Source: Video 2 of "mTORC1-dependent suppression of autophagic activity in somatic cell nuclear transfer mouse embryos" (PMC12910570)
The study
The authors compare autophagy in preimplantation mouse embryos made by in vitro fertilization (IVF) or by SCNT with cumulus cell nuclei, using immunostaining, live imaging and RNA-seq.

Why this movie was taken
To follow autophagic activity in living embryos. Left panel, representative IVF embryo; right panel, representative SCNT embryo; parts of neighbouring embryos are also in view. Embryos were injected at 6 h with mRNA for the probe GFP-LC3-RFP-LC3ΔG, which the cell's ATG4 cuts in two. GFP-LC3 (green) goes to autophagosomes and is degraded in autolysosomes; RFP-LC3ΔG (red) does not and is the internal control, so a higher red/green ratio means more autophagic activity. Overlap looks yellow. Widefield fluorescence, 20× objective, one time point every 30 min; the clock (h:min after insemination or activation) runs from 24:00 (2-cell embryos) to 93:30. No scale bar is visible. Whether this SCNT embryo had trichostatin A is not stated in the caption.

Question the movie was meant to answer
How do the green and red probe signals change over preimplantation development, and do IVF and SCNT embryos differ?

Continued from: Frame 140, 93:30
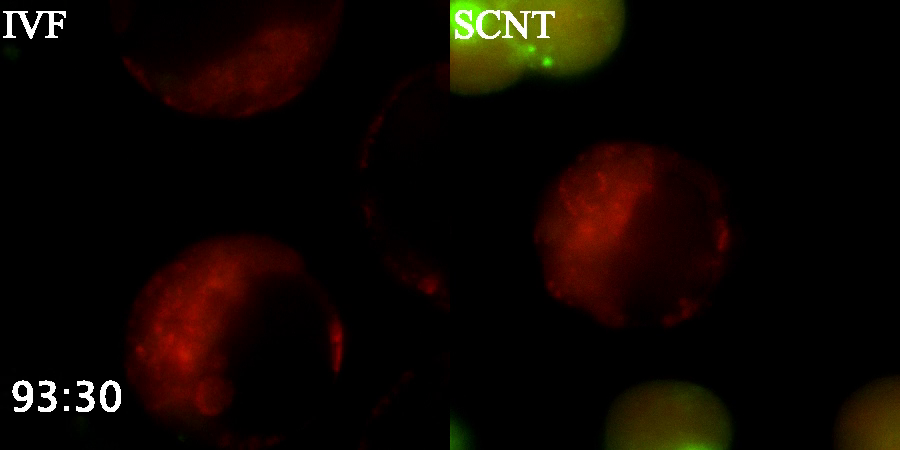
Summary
ATG4 cuts the probe into GFP-LC3, which autophagy destroys, and RFP-LC3ΔG, which stays behind, so preferential GFP loss records accumulated autophagic flux. At 24:00 both two-cell embryos carry both signals. The SCNT embryo cleaves to four cells by 30:30 but stays there about 18 h; the IVF embryo cleaves asynchronously between 37:30 and 40:30 and starts its third cleavage only about 12 h later. GFP-LC3 falls while RFP-LC3ΔG persists, slowly and equally in both embryos until about 42:00, then much faster in the IVF embryo. The IVF embryo is RFP-dominated by about 46:30; the SCNT embryo reaches the same balance at about 54:00. Both appear to compact around the 60-h mark, probably by tightening adhesion. Fluid pumping by the trophectoderm then opens a blastocoel in the IVF embryo from about 80:00 and in the SCNT embryo from about 84:00. Each cavity collapses and refills, showing that the epithelium can reseal. Both embryos end as RFP-dominated blastocysts at 93:30. RFP also dims late, so general probe turnover contributes. Several SCNT neighbours never visibly divide and stay comparatively GFP-rich.

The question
The movie answers this partly. In both embryos GFP-LC3 falls, gently at first and steeply after about 42:00, while RFP-LC3ΔG persists longer, consistent with substantial autophagic flux (24:00 and 39:30 against 64:00). The SCNT embryo is slightly more RFP-shifted until 43:00. The IVF embryo then overtakes it, and from 43:00 to 48:30 its RFP-to-GFP ratio climbs about three times faster. The gap is still widening at 55:00, narrows by 64:00 and matters little by 82:30, when GFP is nearly gone in both. The SCNT embryo passes the same ratios about 7 to 10 h later. Five IVF embryos in the companion movie rise roughly two- to threefold by 48:00, against about 1.7-fold here after SCNT, which supports the lag, although display scaling may differ. This pair therefore suggests slower, not absent, GFP loss after SCNT. It cannot establish a general difference: there is one featured embryo per group, with unknown probe dose, different clock starts, only display intensities and no flux inhibitor. Once GFP is nearly gone, later flux is poorly reported.

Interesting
1. Undividing SCNT neighbours, probably arrested near the two-cell stage, retain GFP-LC3 to 93:30, some with GFP-rich caps or spots, whereas another SCNT neighbour, lobed by 63:30, turned RFP-rich from about 55:00. Low flux could contribute to arrest, or arrested, failing cells could stop clearing LC3. The association is suggestive in these few, partly visible embryos; its cause is unknown. Compare ratios before arrest, stimulate autophagy in SCNT embryos, and arrest IVF embryos chemically.

2. RFP-rich, GFP-poor puncta appear from about 58:00 in the SCNT embryo and later cluster, with similar structures in IVF embryos. They may be lysosomes retaining RFP, which resists lysosomal digestion [PMC9385206], or aggregates. I am confident they exist but unsure of their identity. Confocal imaging with LysoTracker or LAMP1, plus bafilomycin and an RFP-only control, would help.

3. The SCNT embryo leads at second cleavage by at least 7 h, leads at third by about 4 h, yet cavitates 4 to 5 h later. Its long four-cell stage matches the extended third cell cycle reported for cloned mouse embryos, which also have fewer cells; its early second cleavage does not match their extended second cycle [PMC3329427]. Fewer cells or delayed trophectoderm maturation could slow cavitation. The order is clear in this pair; its generality is uncertain. Count nuclei and time CDX2, tight junctions and Na⁺/K⁺-ATPase across many embryos.

